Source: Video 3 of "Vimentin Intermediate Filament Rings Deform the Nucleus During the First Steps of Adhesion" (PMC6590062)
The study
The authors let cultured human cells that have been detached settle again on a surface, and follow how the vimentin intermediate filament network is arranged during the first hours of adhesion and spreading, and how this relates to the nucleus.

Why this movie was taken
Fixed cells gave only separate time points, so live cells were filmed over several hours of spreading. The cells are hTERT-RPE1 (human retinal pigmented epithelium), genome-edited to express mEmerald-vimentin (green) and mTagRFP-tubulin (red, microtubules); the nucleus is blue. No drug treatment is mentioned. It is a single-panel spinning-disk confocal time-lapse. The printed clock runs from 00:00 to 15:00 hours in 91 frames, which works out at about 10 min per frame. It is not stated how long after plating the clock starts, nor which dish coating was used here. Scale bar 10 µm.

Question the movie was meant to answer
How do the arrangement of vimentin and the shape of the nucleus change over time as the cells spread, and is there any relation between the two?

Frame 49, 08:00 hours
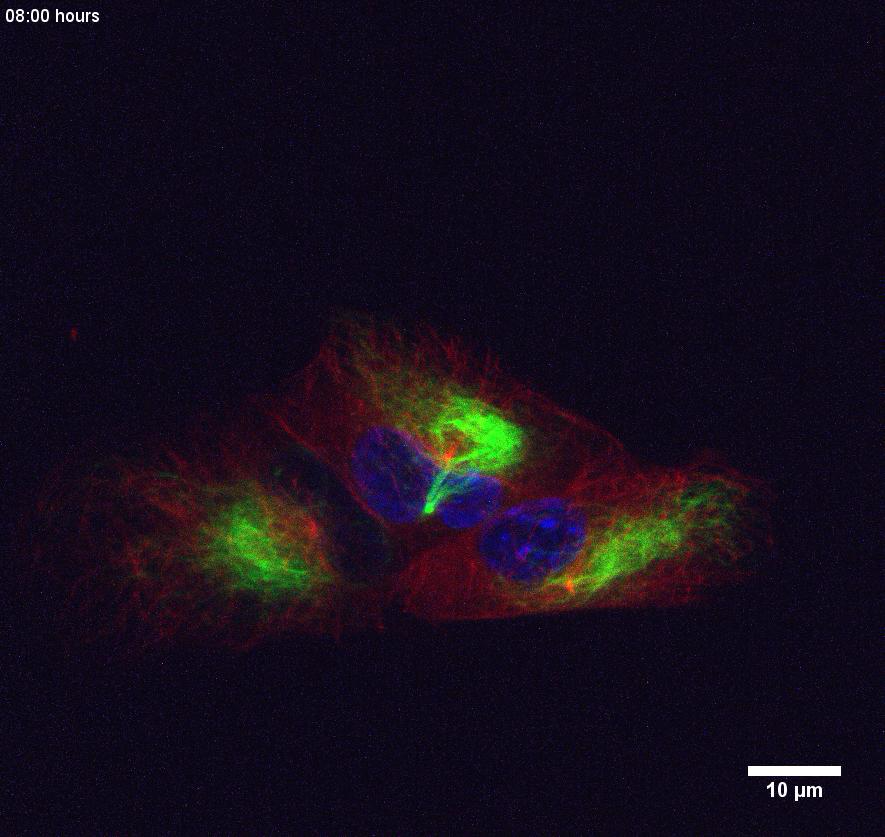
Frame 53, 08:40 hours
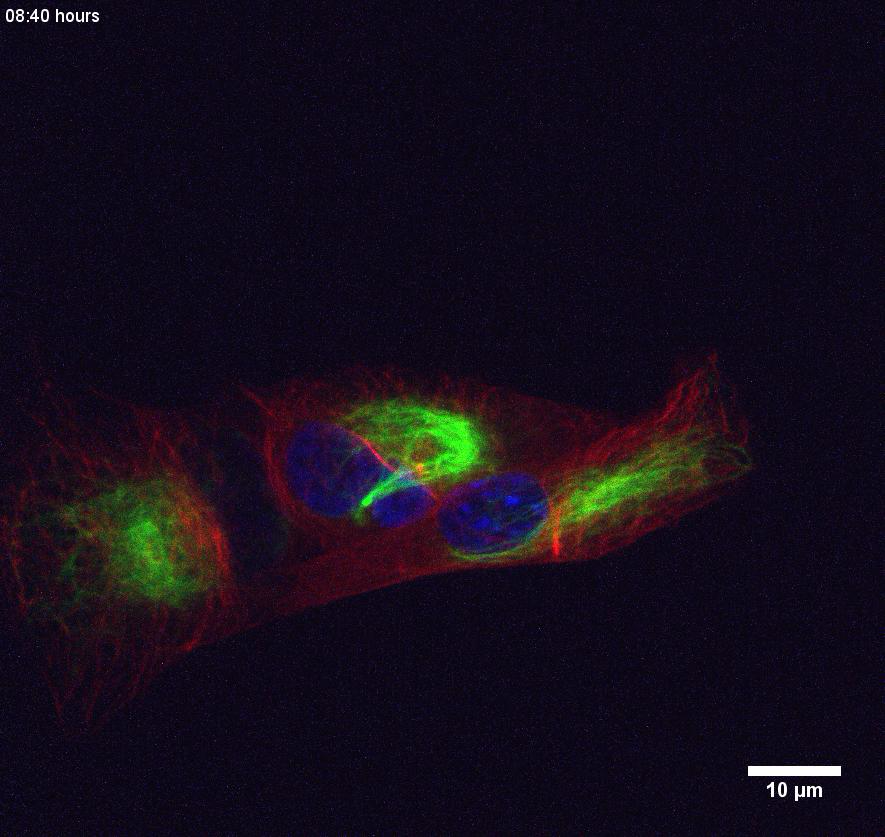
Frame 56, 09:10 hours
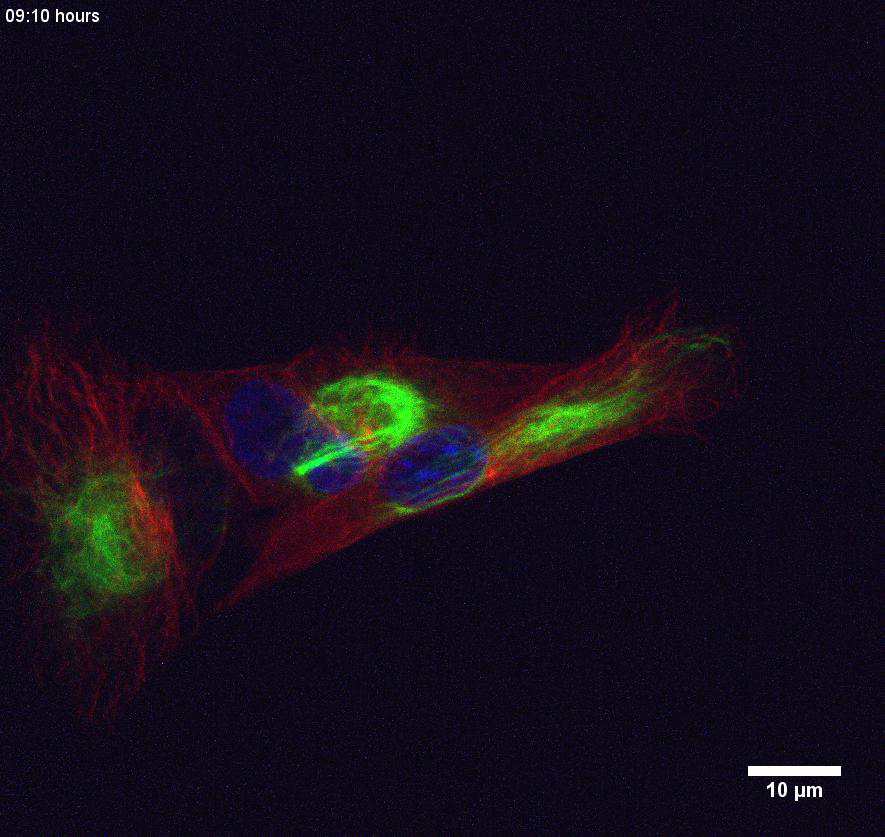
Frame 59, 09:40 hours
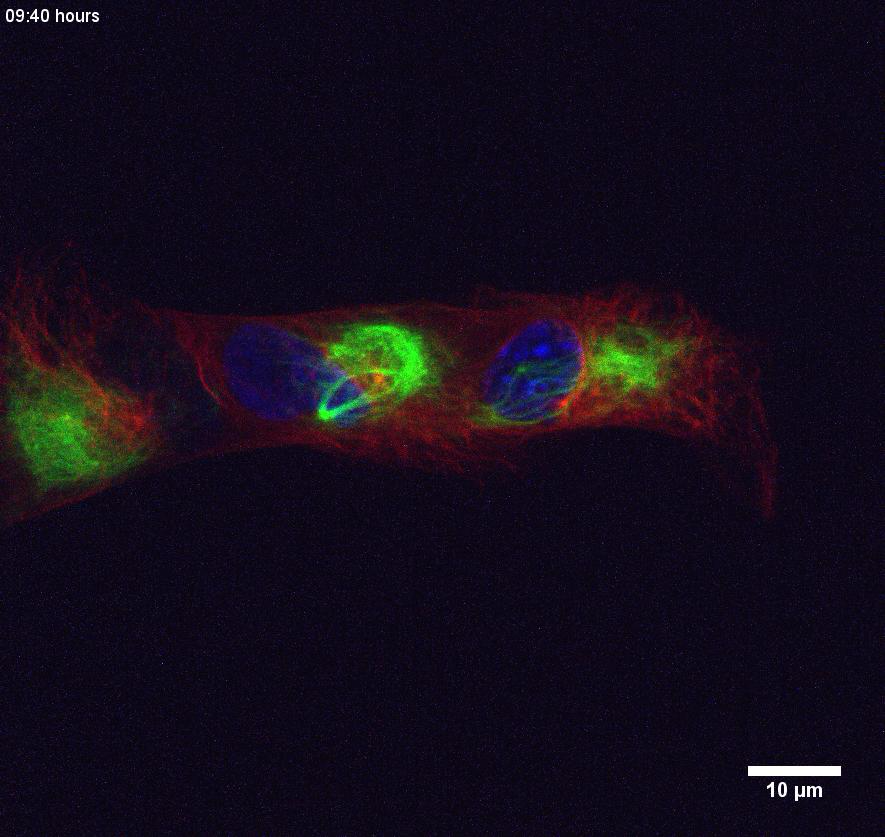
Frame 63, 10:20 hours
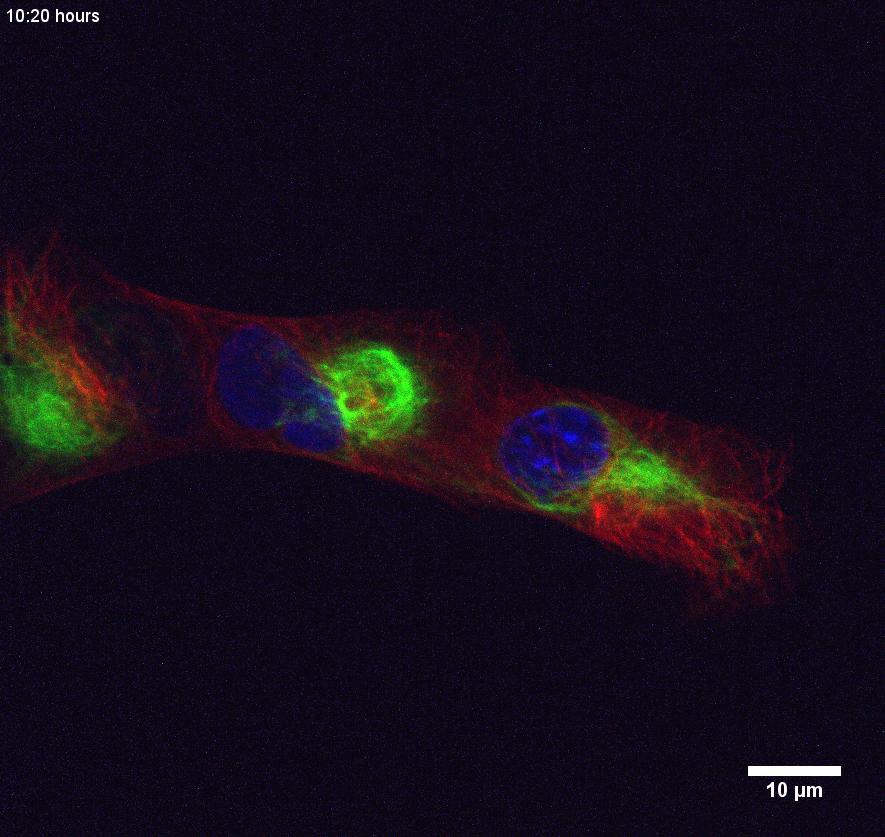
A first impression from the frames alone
The loop may be withdrawn because the centrosome moves from the nuclear waist to the nuclear end. Seen: at 08:00 the centrosome and its vimentin lie beside the nuclear waist. As the chain is pulled straight they come to lie over the smaller lobe (09:00-09:20), then at the nuclear end (09:50-10:00). The loop's open side joins this vimentin throughout and its apex travels in the same direction. Inference: traction realigns the nucleus-centrosome axis, and the nucleus is drawn out of a noose tethered to the centrosomal network. This would give nuclear unfolding a mechanical trigger without vimentin disassembly.

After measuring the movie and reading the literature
Centrosome moves first; nucleus-pinching loop slips off later
In one spreading cell (1 of 1 trackable main event) the centrosome slid from the pinched waist of the nucleus to its small end, and about an hour later, as the cells were pulled apart, the vimentin loop that had pinched the nucleus slipped off the same end.

What is missing comes first. Nothing here perturbs the centrosome, dynein, the nuclear linkers or traction; the other three movies carry no tubulin; and this is one event in one cell. The claim that the centrosome move causes the loop to come off is therefore untested.

The order of events is seen. The source paper already shows, in this same cell, the vimentin loop sliding along the nucleus and merging with the vimentin ball beside it. I tracked loop apex, centrosome and nuclear outline. For over four hours the loop sat in the groove (0.56 of nuclear length) with the centrosome opposite (0.51). From frame 49 to 55 the centrosome moved along the flank to 0.90 while the apex crept from 0.57 to 0.62. The apex then ran to the end by frame 61. Half-way points are about 70 min apart, or 65 min measured from the big-lobe centre. The first reader's refuting order, apex first, did not occur in this event.

The nucleus opened in two steps: the centrosome-side groove by frame 55, while the loop-side groove deepened and opened only as the loop slid; it partly re-notched afterwards, where a fainter second loop lay. The apex-centrosome distance stretched to 8.1 µm, then fell to 3.1. Summed vimentin held within a few per cent.

A further test weakens the centrosome reading. The first reader put both moves down to the chain being pulled straight. In fact there are two mechanical phases. The cell sheet narrows from 31 to 22 µm during the centrosome move, with the nuclei staying 15-18 µm apart. Then a tail beneath the cell is withdrawn and the nuclei part to 32 µm, half-way at frame 57.8, just before the apex slides at 59.5. The apex follows this parting more closely (r 0.94) than it follows the centrosome (0.70). The centrosome barely moves during the slide, and step-lag correlation shows no positive peak. A second, fainter loop came off at frames 69-72 with the centrosome already at the end.

So stretching is the likelier immediate trigger, and the centrosome move at most prepares it: the first narrowing alone did not release the loop. The nucleus hardly rotated before frame 60, so 'realignment' is the centrosome travelling along it.

Figures 1-4 and S3 were viewed; the text I read does not discuss the centrosome. Searches of open papers found vimentin-shaped nuclei but not this sequence. Worth a test by holding the centrosome while stretching ring-bearing cells.

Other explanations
1. Stretch alone: narrowing and pulling of the cell chain separately moves the centrosome and pulls the loop off, the centrosome having no role (about 0.35). For: sheet height falls with the centrosome move, and the nuclei part just before the apex slides. Against: the first phase of narrowing (30.9 to 22.2 µm) did not move the loop, and its notch deepened. Not excluded.
2. The loop shortens or relaxes by itself, timing coincidental (about 0.1). For: 8.1 to 3.1 µm recoil after the centrosome stopped. Against: more than 4 h of stability, then slipping within about 2 h of the centrosome leaving the waist.
3. Disassembly of the loop (under 0.05 as sole cause). Against: bright continuous loop to f60, steady summed green; local loss or loss of nuclear anchorage is not excluded.
4. Projection or focus artefact (under 0.05). Against: two coordinate systems agree, notch change is in a separate channel.

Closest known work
Nearest: PMC6590062 (opened, source): same cell, same sliding and merging with the anchored knot. Left as new: the centrosome's move before the slide, the two-step opening of the grooves, and the parting of the nuclei just before the slide.
PMC11647624 (passages opened): vimentin at nuclear concavities needed for dysmorphic nuclei; nocodazole did not restore shape; no release event or centrosome in what I read.
PMC7590159 (passages opened): vimentin bundles align with nuclear grooves; no centrosome hits.
PMC12237251 (passages opened; abstract): motor-driven vimentin repositioning, a possible test; searched terms hit only references.
PMC11285968 (abstract only): vimentin and centrosome function.
PMC13751303 (abstract only): losing the vimentin cage exposes nuclei to microtubule forces; different setting.
Biedzinski 2020: seen only as a reference; not found by search.

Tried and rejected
Step cross-correlation of centrosome and apex: 4-12 points, no positive peak, strongest value negative; counts against a drag but is too short to settle it. Simple blue threshold merged nuclei; watershed used instead, and merged frames 28, 30, 32, 36 left out. My first report treated the f56-57 jump as field shift and traction as unmeasured; both corrected by checks. Early loops (f1-16) overlap too much to track. The second loop's apex was judged from images and a green profile, not tracked frame by frame. Videos 1 and 2 have no centrosome marker and saturated or blurred nuclei, so not scored.

